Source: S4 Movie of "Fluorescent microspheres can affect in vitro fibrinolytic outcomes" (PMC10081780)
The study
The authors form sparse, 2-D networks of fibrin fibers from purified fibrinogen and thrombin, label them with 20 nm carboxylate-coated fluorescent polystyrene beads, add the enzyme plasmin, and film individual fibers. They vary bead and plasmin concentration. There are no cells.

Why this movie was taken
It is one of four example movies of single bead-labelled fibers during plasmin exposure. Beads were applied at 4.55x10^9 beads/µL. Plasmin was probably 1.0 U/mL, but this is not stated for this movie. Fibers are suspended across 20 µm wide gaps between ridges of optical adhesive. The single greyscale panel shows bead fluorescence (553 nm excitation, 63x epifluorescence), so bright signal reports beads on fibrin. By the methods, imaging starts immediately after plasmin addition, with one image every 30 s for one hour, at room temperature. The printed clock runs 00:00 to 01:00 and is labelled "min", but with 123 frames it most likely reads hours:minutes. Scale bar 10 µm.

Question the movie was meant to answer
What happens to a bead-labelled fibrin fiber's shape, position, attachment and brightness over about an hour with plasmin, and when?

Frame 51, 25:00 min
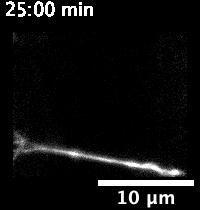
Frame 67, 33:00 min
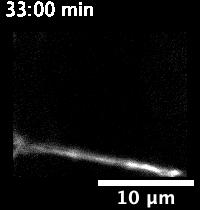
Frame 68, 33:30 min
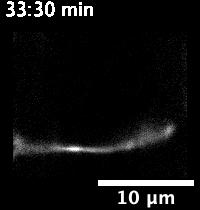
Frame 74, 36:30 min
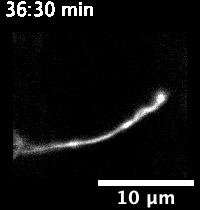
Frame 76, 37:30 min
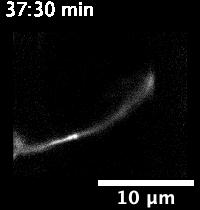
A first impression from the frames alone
Release gives a sideways swing with almost no axial recoil. Frames show the tip moving about 4.5 µm mostly sideways between 33:00 and 33:30, while the near marker-to-tip distance falls only a few percent and the markers stay about 6 µm apart. Fibrin fibers are known to polymerize under tension, so a cut end would be expected to retract toward its anchor. Inference: prestrain was already spent by the early slip, slowly relaxed by internal cleavage, or locked in by bridging beads. Out-of-plane tilt could account for some or all of the apparent shortening, so true recoil may be close to zero.

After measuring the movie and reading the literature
Freed fibrin fiber swings aside, barely shrinks
In this one fiber, freed at one end 33 minutes after plasmin, the bead-labelled part swung sideways by about 4.5 µm but shortened by only about 2-3% in the plane of the image; why it did not spring back is untested.

Fibrin fibers form under tension, so a fiber cut at one end should spring back toward its other anchor. In this movie one fiber is freed between 33:00 and 33:30 and mostly moves sideways: the tip travels 4.7 µm, 4.6 µm of it across the original line. From the bead marker to the bright tip, its traced length falls from 10.7 to about 10.45 µm in sharp frames 70 and 74, a loss of 2-3%. Blurred frames read 4.5-6.5%, as tilt or motion would give. Two internal landmarks stay 5.5 µm apart in the sharp frames. The authors' 23% inherent stretch would give about 19% shortening. So the observation holds in 1 of 1 such release, with two limits: there is no depth information, and the crop hides anything beyond the tip before release.

The cause is untested. No labelled fiber cut without plasmin, no equally late unlabelled release and no tension measurement is available. None of the three other movies repeats the event. In S3 a fully cut fiber shortens overall, although its labelled part may not do so at first. An upper fiber there keeps its spacing when one branch is lost.

The likeliest account is that plasmin had lengthened the fiber's resting length, so that little stretch was left to recover. This is established behaviour in the same kind of preparation (PMC4340865). Weak support comes from slow broadening of the left and middle fiber, with 14-20% extra mid-span width in six frames while the right end is unchanged. Against it, the fiber stayed straight to about 0.06 µm until release, and one column narrowed over time.

An early slip, when a right-hand branch was lost, moved the marker 0.65 µm toward its anchor. The dim fork yielded, but the labelled trunk did not shorten. This counts against the slip having spent the trunk's tension, and it fits the rival that the labelled trunk holds its length. Fig 1d, the paper's other example, appears to lose about a fifth of its span, which speaks against a general rule. The fork spot also drifts throughout, so its 0.25 µm step at release is not clean.

The paper already describes this movie as cleavage without collapse with a loosely floating end, and suggests bead stiffening. It plots no recoil. Its Fig 6 reaches only about 370 s at this bead dose, so how this 33-minute release was scored is unclear. What remains new is a small measurement in one fiber.

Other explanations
1. The labelled trunk holds its length whatever the load, through bead coating or thickness (about 30%). For: constant spacing through slip and release; the paper proposes bead stiffening. Against: Fig 1d, the paper's other 'no collapse' example, looks about 19% shorter than its span (uncalibrated reading), near the 19% that 23% prestretch predicts, though its bare end may account for that. Bead density was not measured or varied here.

2. Recoil took place in a bare distal end outside the crop (about 10%). For: the end is clipped. Against: it would not explain the unshortened labelled trunk.

3. Tilt before or after release (about 10%). It explains the larger loss in blurred frames; a tilt before release could hide some recoil. No z data.

4. Drift, splicing or scaling: unlikely, as landmark distances are internal.

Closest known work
PMC4340865 (opened in passages) is nearest: bead-labelled single fibrin fibers on ridges with plasmin. Same: prestrained fibers lose strain and lengthen; cut pieces persist undigested. Differs: elongation is described in fibers held at both ends. Left as new: only a landmark measurement of small shortening at a late release, in one fiber.

PMC10081780 (source, opened): same movie and outcome class; recoil not measured.

PMC5467299 (passages): review repeating loss of tension.

PMC11703044 (passages): model in which tension snaps partly digested fibers; no recoil measurement in those passages.

Cone et al. (inherent tension) and Rimi & Helms, cited by the source, were not found by search (28, 30, 38) and not opened, so they may hold closer results.

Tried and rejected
- First tip tracing clipped the pre-release end (mask at row 172) and failed in several frames; replaced by marker-to-blob tracing.
- Stretch fits with correlation below 0.9 are unreliable (frames 68, 69, 73, 76, 78-92 among them), from defocus.
- The early slip as the main place where tension was spent: withdrawn, because the trunk did not shorten in it.
- Width as a tension gauge: kept only as weak support, with one column going the other way.
- S3 lower fiber as a clean positive control: its free-end blob may be the bead that was 15.3 µm from the edge before the cut (16.0 µm after), so its labelled part may not have shortened at first. It shows that loss of total length is detectable, not loss of labelled length.
- S3 left node unreliable before frame 7.

